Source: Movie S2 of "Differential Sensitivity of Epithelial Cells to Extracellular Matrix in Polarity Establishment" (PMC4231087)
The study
The author compares three epithelial cell lines, MDCK II (dog kidney tubule), EpH4 (mouse mammary gland) and R2/7 α-Cate (human colon cancer cells given back α-catenin), grown as flat sheets, in Matrigel or collagen gels, or in suspension, and asks how each line organises itself in 3-D.

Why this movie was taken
It is one of three matching live recordings, one per cell line; this one is labelled EpH4. Cells in ordinary serum-containing medium, with no gel added, were placed in a U-bottom well of a Lipidure-coated 96-well plate, whose walls cells cannot stick to, and left 1-2 h to settle before imaging. Transmitted-light view through a 10× phase objective on an inverted microscope; no fluorescent marker, single panel. One image every 30 min for 24 h (49 frames). The clock starts at 00:00 and ends at 001:00:00 (one day). Scale bar 101 µm. The starting cell number for this well is not given in the caption.

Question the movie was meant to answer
How do EpH4 cells behave over a day when they cannot attach to the well; do they move, contact one another or change arrangement, and when?

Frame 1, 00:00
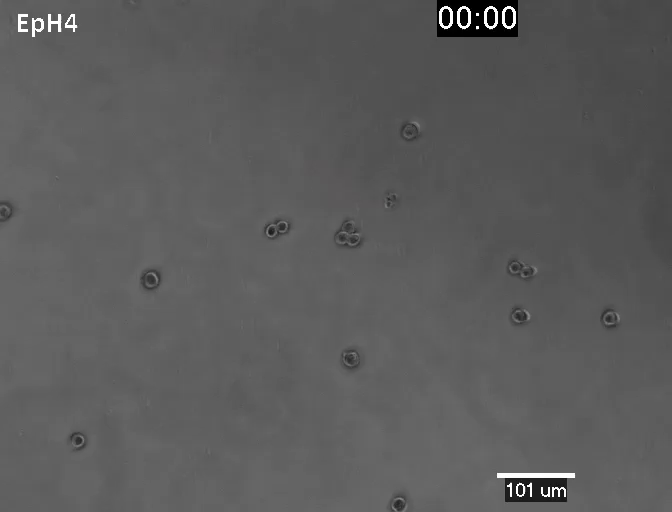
EpH4 cells are mouse mammary epithelial cells that normally live as a sheet. Integrins hold their basal side to matrix, E-cadherin linked through catenins to cortical actin joins neighbours, and together these cues tell each cell where to build its apical surface. Here the Lipidure coating removes the substrate, so the cells have little to spread on or pull against, and cell-cell adhesion is the main anchorage left, although serum or the cells themselves could supply some matrix protein. The test is whether such cells can still move, find one another and rearrange.

At the start, one to two hours after seeding, the cells are rounded and roughly 20 µm across, with no lamellae, as expected when cortical tension is not opposed by adhesion to a surface. Eight of the fifteen are single and lie several cell diameters apart; two pairs and one trio are already touching. Each member of these groups keeps its own round outline with a deep notch between neighbours, so the contacts are still narrow and have not compacted. They may be early cadherin contacts, incomplete dissociation or cells that merely settled together. The right-hand cells share a bright rim on the same outer side, which therefore reads as optics of the sloping well and not as blebs or protrusions. A much smaller granular body is probably a dying cell or fragment. A single frame cannot show motility.

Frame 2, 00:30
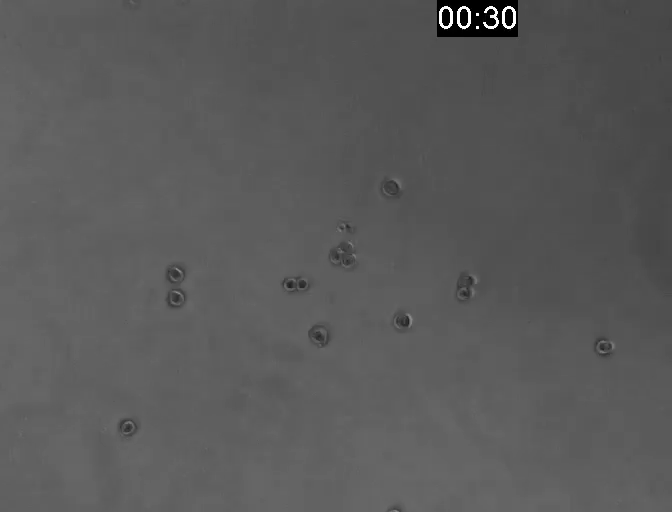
The cells are gathering toward a common low region near the middle of the field, most likely by rolling or sliding down the curved, non-adhesive well rather than by crawling. Cells on the left have shifted right, several on the right have shifted left, and upper ones have come down. Matched by nearest position, most moved tens of µm and one about 150 µm in half an hour, fast for epithelial crawling. The small granular body was carried inward too, by nearly 70 µm, which favours gravity or fluid flow, though one cell at far right moved mainly sideways to this path.

The pairs and trio travelled and turned as units, so their contacts withstand this gentle motion, but deep notches remain and nothing has compacted. Two cells at left now lie close together, probably one already in view and the cell that was at the left edge, which would have come in by more than 200 µm. Fifteen cells are visible before and after, so a division is not needed to explain them. One single cell has become irregular, perhaps from blebbing.

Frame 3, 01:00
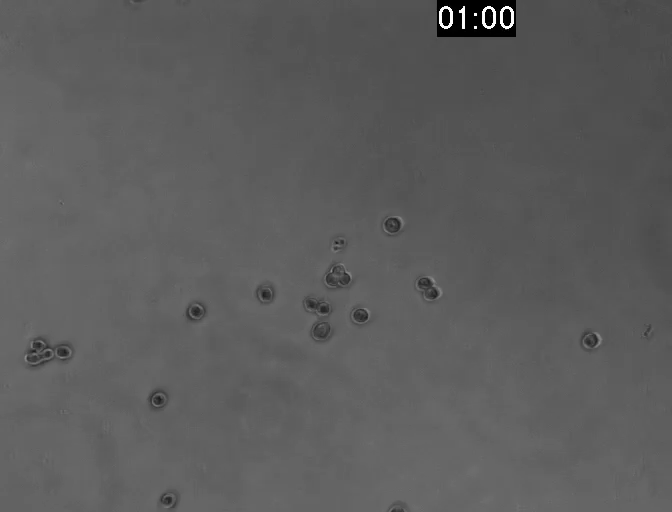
The EpH4 cells are still being funnelled toward the low point of the well, and passive settling still explains the motion best. Cells above it came down, the right-hand pair and a nearby single cell moved left by roughly two cell diameters, and the irregular cell, already near the convergence point, hardly moved. The granular body drifted along with the trio, so inward travel needs no living motility.

Existing contacts are holding: both pairs and the trio travelled intact and turned as units, and a chain-like group of about four cells came in from the left edge already assembled. The trio's outline looks more continuous, which could be early broadening of its contacts, but focus has changed too. The central pair now lies just above the irregular cell, with a gap still visible. That cell has become a smoother oval, so its irregularity was probably transient or optical.

The two close left-hand cells apparently separated, one moving farther inward, so their proximity was probably not stable adhesion.

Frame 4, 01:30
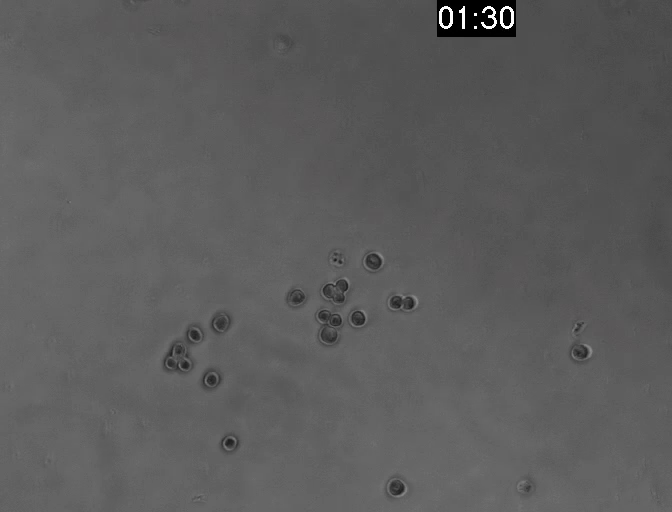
The EpH4 cells are still being brought together mainly by passive settling, and this has now produced a new contact: the central pair has moved down against the large cell beneath it, closing the gap to form a three-cell group. That large cell has rounded up, while deep notches remain, so this is touching, with no sign yet of cadherin-driven compaction.

Transport is uneven. The left-hand group came in by roughly 180 µm, singles below and beside it by about 40 to 110 µm, and central cells by less, as expected if the wall flattens toward the bottom. The far-right cell advanced only about 20 µm while nearby debris moved about 90 µm, so flow or uneven wall contact probably contributes.

The chain-like group now appears as a trio with a separate cell just ahead, so its end cell probably detached or was only loosely apposed. The original trio again shows distinct lobes after turning, so its smoother outline earlier was probably orientation or focus, not contact broadening.

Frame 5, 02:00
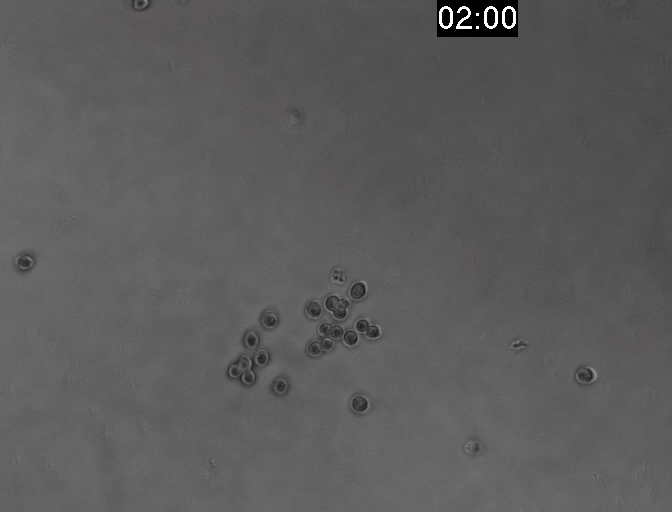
One EpH4 cell has probably begun dividing without an attached surface: the large rounded cell beneath the central pair is replaced by two smaller, touching cells. Each has roughly half its estimated volume, and neighbouring singles can be matched elsewhere, so arrival of a second cell is less likely. Its rounding at 01:30 now looks like mitotic rounding, although no chromosomes or cleavage furrow were seen. Other anchorage-dependent cells held in suspension stall late in G1 or at the end of cytokinesis (PMC3741384), so this cell had probably already committed to divide, and the daughters may still be joined by a midbody that this view could not show.

Passive settling continues, as the left-hand cells shift inward together by several cell diameters and two newcomers appear at the edges. The right-hand pair and a single cell have closed in beside the central pair, making a loose row with narrow contacts or small gaps. The left trio travelled intact. Notched, rounded outlines remain, so cells are being crowded together but have not compacted. The far-right cell still does not converge, whereas nearby debris does.

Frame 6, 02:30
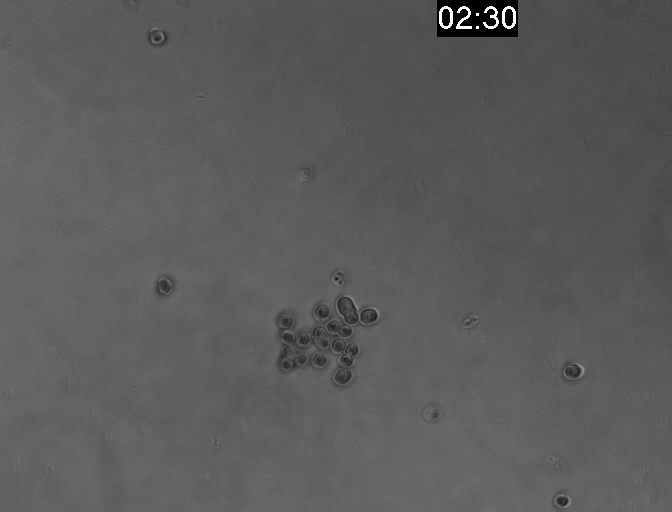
The EpH4 cells have been gathered into one loose, apparently single-layered raft, and two contacts may now be starting to broaden. The presumed daughters are best matched to a large oval with two dark bodies inside one smooth outline. That fits sister cells pressing together through cadherin and cortical remodelling, although furrow regression into a binucleate cell or a failed match is possible. In the upper trio, two cells now also share an elongated outline, with the third notched at its end. An earlier smooth trio outline reversed on turning, so both need to persist before I call this compaction.

Settling still supplies most of the transport: the left group came in by roughly 60 µm, the cell below moved up to join, and a left-edge newcomer travelled about 190 µm. The loose row broke up as its right-hand pair and single cell swung below the central pair, so contacts between groups remain weaker than those within pairs.

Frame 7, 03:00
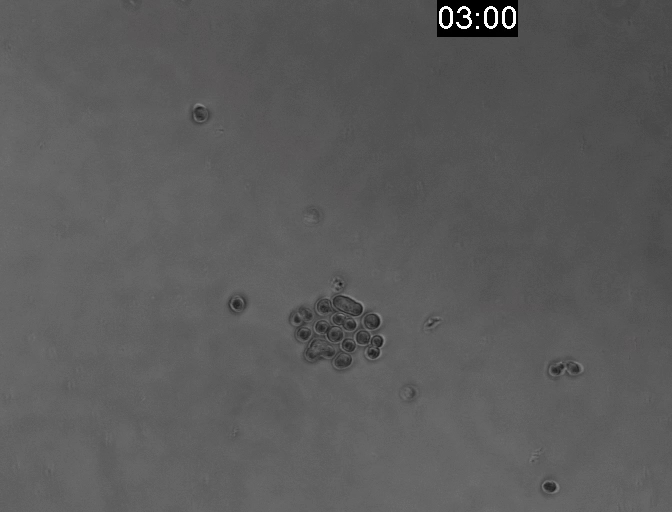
Cell-cell adhesion is now probably reshaping the EpH4 groups as gravity packs them together. The upper trio has turned by roughly a third of a right angle, yet its end notch has nearly gone and it is now a smooth capsule. The left trio has also merged into one lobed body with faint internal boundaries. Smoothing that survives turning favours real contact broadening, probably cadherin-catenin adhesion with cortical actin remodelling. Both central and right-hand pairs remain notched, so compaction varies between groups.

The isolated far-right cell has become two smaller, touching cells, probably by division, although arrival from the edge is possible. A split pair at the raft's left margin could be another division or two neighbours meeting.

The two-bodied oval has no clear match. The presumed sisters may have separated or turned, so its fusion-like outline no longer supports compaction.

Settling continues: the raft is rounder, and two outlying left cells moved about 90-110 µm inward.

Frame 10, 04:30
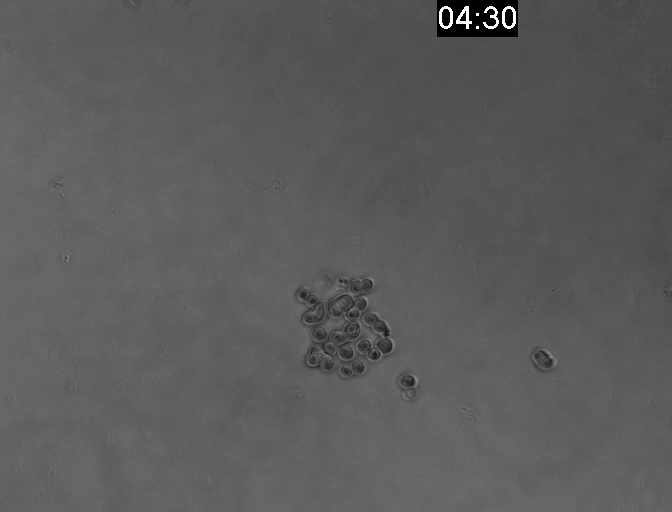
EpH4 contacts are now visibly being reshaped, and the loose raft is becoming an open, chain-like network. The clearest case is the isolated far-right pair, the presumed sisters, whose deep notch faded as they became one short oval crossed by a boundary. No crowding pressed them together, so cadherin adhesion with cortical remodelling is likely, but daughters still linked after stalled cytokinesis also close up into one elongated body in other suspended cells (PMC3741384), and tilting could shorten the outline. The upper trio stayed joined while turning, with a shallow notch at 03:30 that closed again by 04:00. By contrast, the left trio's smooth merger at 03:00 reverted to separate lobes by 03:30, so that smoothing was not lasting contact broadening.

Gaps have opened inside the raft while joined cells stay linked, perhaps because tightening contacts pull cells away from weaker neighbours; divisions and arrivals may also loosen the packing. Two large edge cells, one at right by 03:30 and one at the bottom by 04:30, were each replaced by two smaller touching cells, probably divisions.

New cells still slide in: a notched pair entered from above at 03:30, travelled about 180 µm in the next half hour and lay against the raft's upper edge by 04:30. The lower-right cell slowed from roughly 150 to 55 to 20 µm per half hour, as expected on a flattening wall, though it also met a faint body there.

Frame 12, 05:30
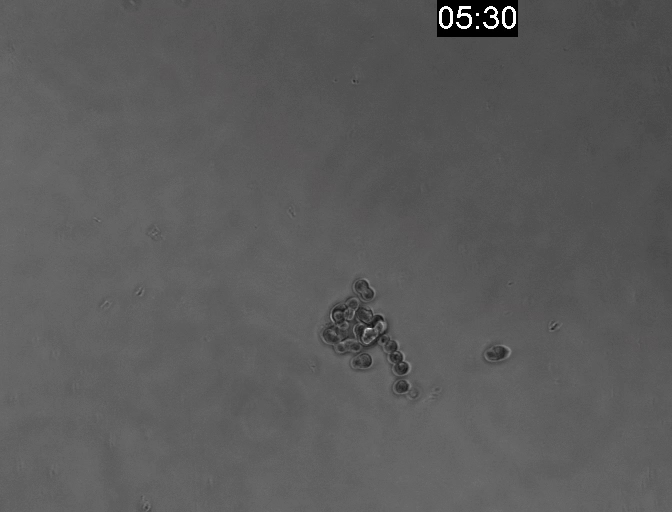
The EpH4 raft has folded in on itself and is turning from an open, single-layered network into a compact and probably multilayered cluster. It tightened a little by 05:00, then most of its internal gaps closed within the next half hour. Cells now overlap around a bright, refractile patch, most likely stacked cells, though a dying cell could look similar. Forces passed through linked cells probably drive this, with gravity helping, because a raft already resting on the bottom should not pile up by sliding alone. Cortical contraction is one candidate, but cells moving over one another is another: in α-catenin-restored colon cells, spheroid rounding needed the cadherin-catenin complex yet continued with myosin II inhibited, and actin-based motility was proposed instead (PMC10511042). The open network of 04:30 was therefore a transient stage.

Adhesion remains uneven: a row of three or so round cells with narrow contacts trails from the lower right, probably raft-margin cells swung outward, and the upper pair is notched and separate.

The far-right pair kept its joined oval through turning, strengthening the case for a stable contact. It moved inward by about 65 µm, faster in the second half hour.

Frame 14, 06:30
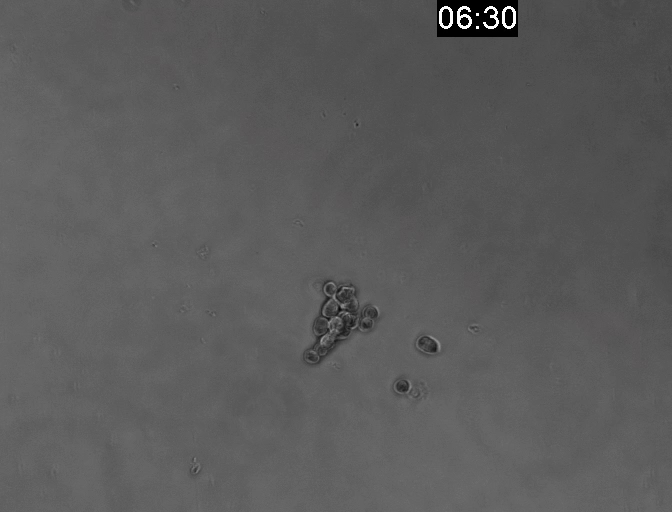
The EpH4 cluster is now closing its remaining internal gaps while it turns, probably as a partly linked body. By 06:00 the trailing row had left the lower-right side and a similar arm projected at lower left, while the notched upper pair had moved to the right flank. Both shifts fit clockwise turning, and the cadherin contacts in the row probably transmit the force, although the row could have been absorbed and other cells pushed out. Because the pair looked separate yet travelled the same way, fluid flow may contribute; active collective rotation is not shown.

By 06:30 the core is denser and overlapping, but the cluster is elongated, with an arm and rounded cells at its margin, so compaction is incomplete. The pair sits against or very near it, still notched.

The far-right joined pair came in by roughly 85 µm, mostly after 06:00. Nearby debris moved similarly, which favours passive transport. The lower-right single cell stayed put beside its faint, granular neighbour, perhaps a dying cell, so it was not firmly joined to the row.

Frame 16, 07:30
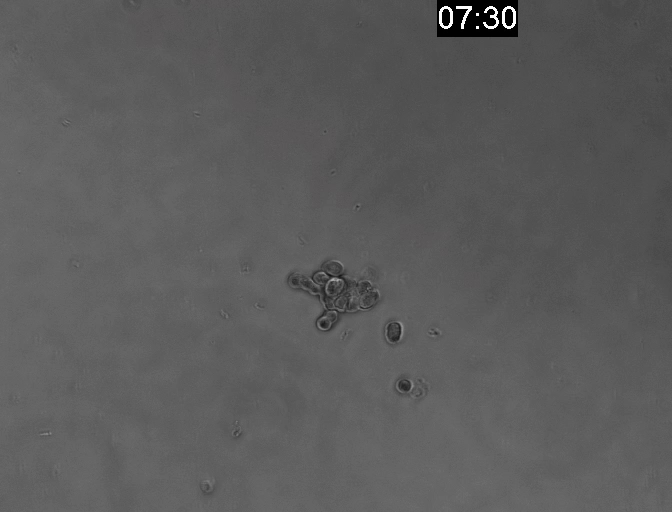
The EpH4 cluster is still turning clockwise, and persistent contacts probably carry its projecting parts around with it. The arm swung from lower left to upper left, mostly by 07:00, while the notched pair passed from the right flank beneath the core to its lower-left margin. The pair travelled farther around than the arm, so the cells are also shifting relative to each other. Nearby debris came mainly inward rather than circling, which makes a simple fluid swirl less likely, but uneven cortical pulling or rolling on the well could both turn the cluster.

The pair now seems attached end-on, probably by a new cadherin contact, though overlap could mimic this. The core shares a smoother lower-right margin, yet it has spread again since 07:00 and rounded cells project from it. Compaction is therefore less steady than I suggested at 06:30; tilting may contribute.

The outlying joined pair turned upright and slid inward by about 45 µm, slowing, but remains separate. The lower-right single cell barely moved.

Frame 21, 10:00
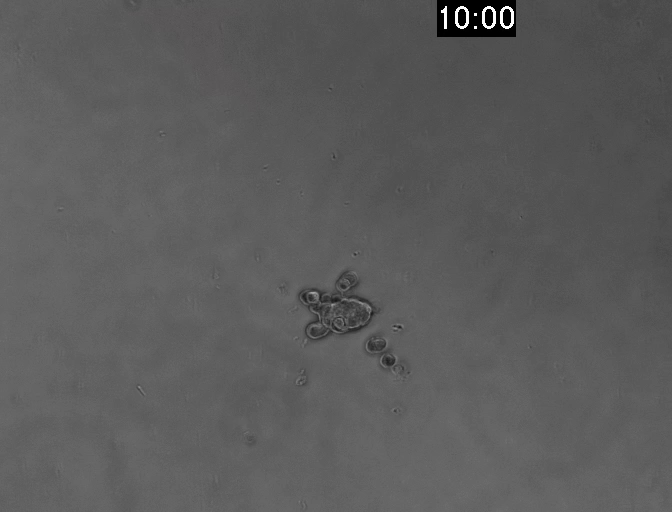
The EpH4 cluster's core is now truly compacting: cadherin contacts have probably broadened while cortical tension pulls the surface smooth. Its cell outlines blurred together by 08:30, and by 10:00 it is a dense oval with a nearly continuous margin. Because this persisted for over an hour, it outlasts the loosening at 07:30, though stacking also hides boundaries.

The notched pair attached at lower left smoothed into one rounded body through several orientations, so its contact probably broadened too. The arm swung upright from 08:30 to 09:30 as the pair moved clockwise, then looked shorter, either folding inward or tilting; the pair swung slightly back, so rotation is not steady.

Joining is selective or slow. The outlying joined pair came almost against the core at 09:00, then lay about a cell diameter away by 09:30, so proximity made no lasting bond. A two-lobed body above also stays largely separate. The lower-right cell moved inward only after 09:30, with its granular neighbour, suggesting passive transport; it now nearly touches the outlying pair.

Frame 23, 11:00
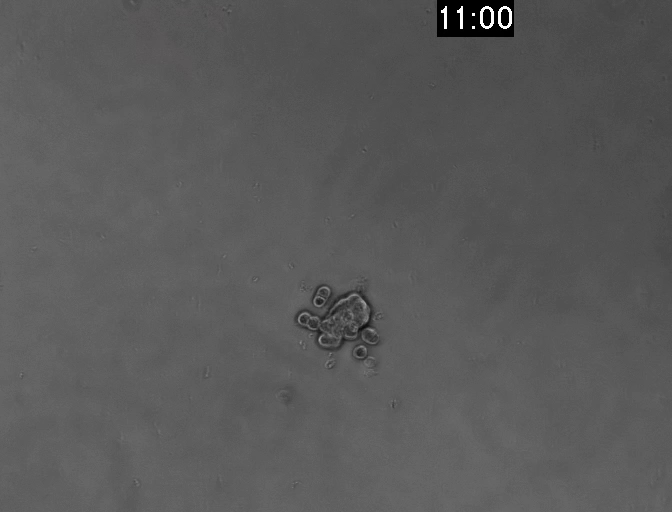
The EpH4 core is drawing its attached cells in, as adhesive contacts probably widen under cortical tension. The pair at lower left, which projected end-on at 10:00, now lies broadside along the core's edge. The gap between it and the arm is closing, and the arm's innermost small cell has merged into the core outline by 11:00. The arm's two outer cells stay rounded and notched, so incorporation proceeds cell by cell; tilting could exaggerate it.

Rotation has reversed. The core's long axis, arm and lower pair turned counterclockwise, the arm mostly by 10:30. The unattached two-lobed body circled the same way, so flow or rolling may contribute, and a fixed direction of collective rotation is unsupported. That body now shows two cells in one smooth capsule with a straight boundary, probably a broad cadherin contact.

The outlying joined pair is back at the right flank, apparently touching, but its 09:00 approach did not last. The single cell came inward with its granular neighbour, again favouring passive transport.

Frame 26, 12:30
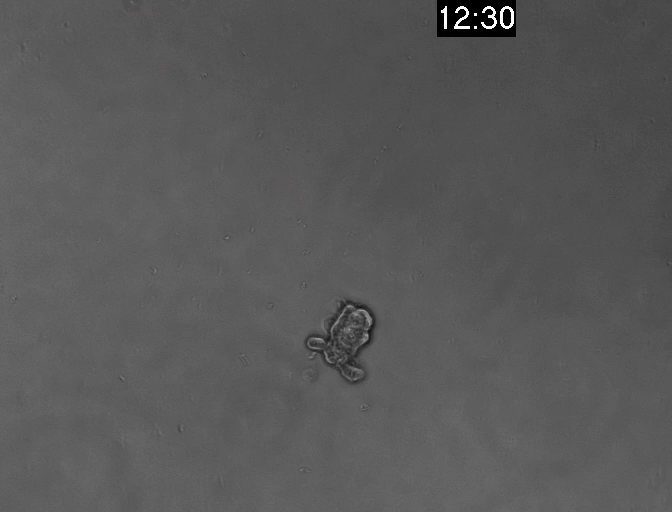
The EpH4 cells are finishing assembly: the last free groups are joining the core, probably through new cadherin contacts. The single cell reached both the core and the outlying joined pair by 11:30, and the three stayed close at 12:00. By 12:30 one smooth, elongated body hangs there from a narrow neck; the single cell has probably been absorbed into it or the neck, although overlap could hide it. Unlike the brief 09:00 approach, this proximity lasted, so adhesion is more likely.

The two-cell capsule slid down the core's left side, met a small two-lobed body, probably the shrunken or tilted arm, and by 12:30 meets the core end-on. The two-lobed body is no longer distinct, so incorporation is likely but not seen directly. The broadside lower pair has blended into the core margin.

The capsule moved counterclockwise and the joined pair clockwise, both toward the core's lower end, so this is not simple shared rotation.

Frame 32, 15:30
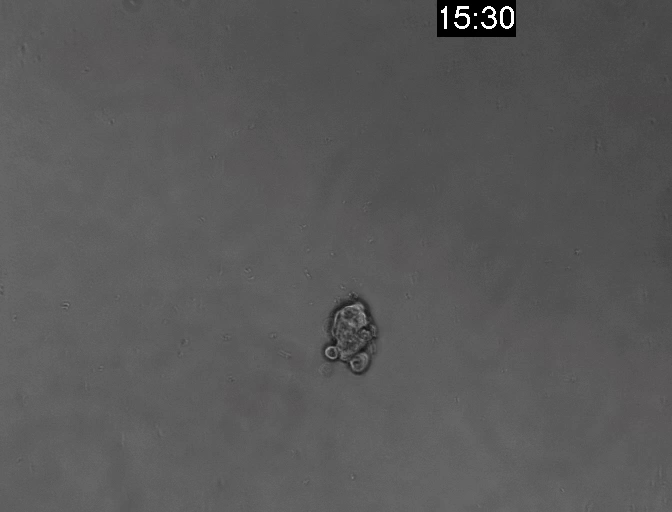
The EpH4 cluster now behaves as one joined aggregate, still rounding up slowly as contacts probably widen. From 12:30 to about 14:00 the core tilted counterclockwise and both lower appendages turned with it, then it tipped partly back. Because these groups approached in opposite senses before 12:30, their shared motion now strengthens the case for lasting cadherin bonds, although passive rocking could turn the whole assembly.

Compaction is not smooth: the lower core thinned into a two-pronged waist at 14:30, then filled out into a denser oval by 15:30. Tissue flow between the lobes or tilting could explain this. The joined pair has become rounder and sits closer to the core, with a curved internal boundary. The two-cell capsule has shown as one ring-like, cell-sized body since 14:30. At 15:00 a second small bright body sat between this ring and the core, and by 15:30 it could no longer be picked out, so the capsule's inner cell was probably drawn into the core margin, though turning end-on or focus could also hide it.

A small round body appeared at the right flank by 15:00, probably a protruding or shed cell. No lumen can be identified.

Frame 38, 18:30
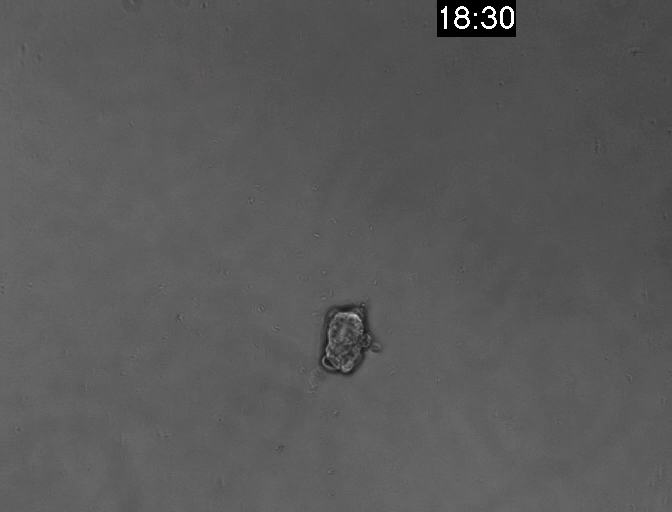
The EpH4 aggregate is absorbing its last large appendages, most likely as cadherin contacts widen and the exposed surface shrinks. The joined pair went first: its cleft with the core closed mostly within half an hour, by 16:00, and by 17:00 it formed the aggregate's rounded lower end. It stayed merged as the aggregate leaned clockwise until about 17:30 and then returned upright, so overlap alone is an unlikely explanation. The ring-like cell on the lower left has followed only partly, flattening from a sphere on a narrow neck into a crescent that is still outlined against the core. Its pale interior does not establish a lumen.

Incorporation is not universal. The small body at the right flank turned into a compact bright spot at 16:30 to 17:00, then by 17:30 was again a pale, rounded body about the size of a cell. The brightening was therefore transient, more likely focus or refraction than death, and whether this cell is joining or being extruded is open. A faint outer body trails from it. The faint granular body at lower left also remains outside. The aggregate is smoother but still elongated and slightly waisted, so rounding is unfinished.

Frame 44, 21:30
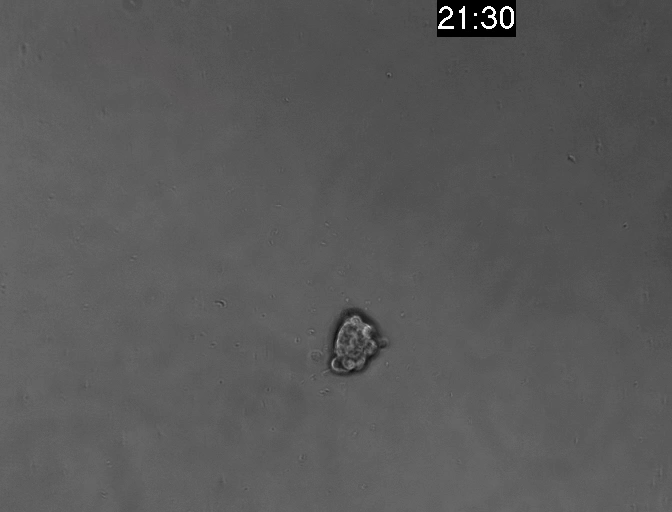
The EpH4 aggregate is becoming shorter and broader, but its surface cells have not settled into a smooth layer. Until about 19:30 it stayed elongated. It then leaned clockwise until 21:00, while its right flank filled out and its waist largely disappeared, and partly righted itself by 21:30 as a lobed wedge. Cells probably slid past one another while cadherin contacts held them together, although tilting could foreshorten the body.

The small inner body at the right flank became a rounded lobe by 20:00 and then part of a bumpy margin, so it is probably a living cell being incorporated; the faint outer body fits debris better and still trails along. The lower-left cell bulges again as a round, ring-like lobe, so its flattening was reversible. Such marginal rounding could reflect weak contacts, mitosis or extrusion, but no division is resolved. No lumen can be identified.

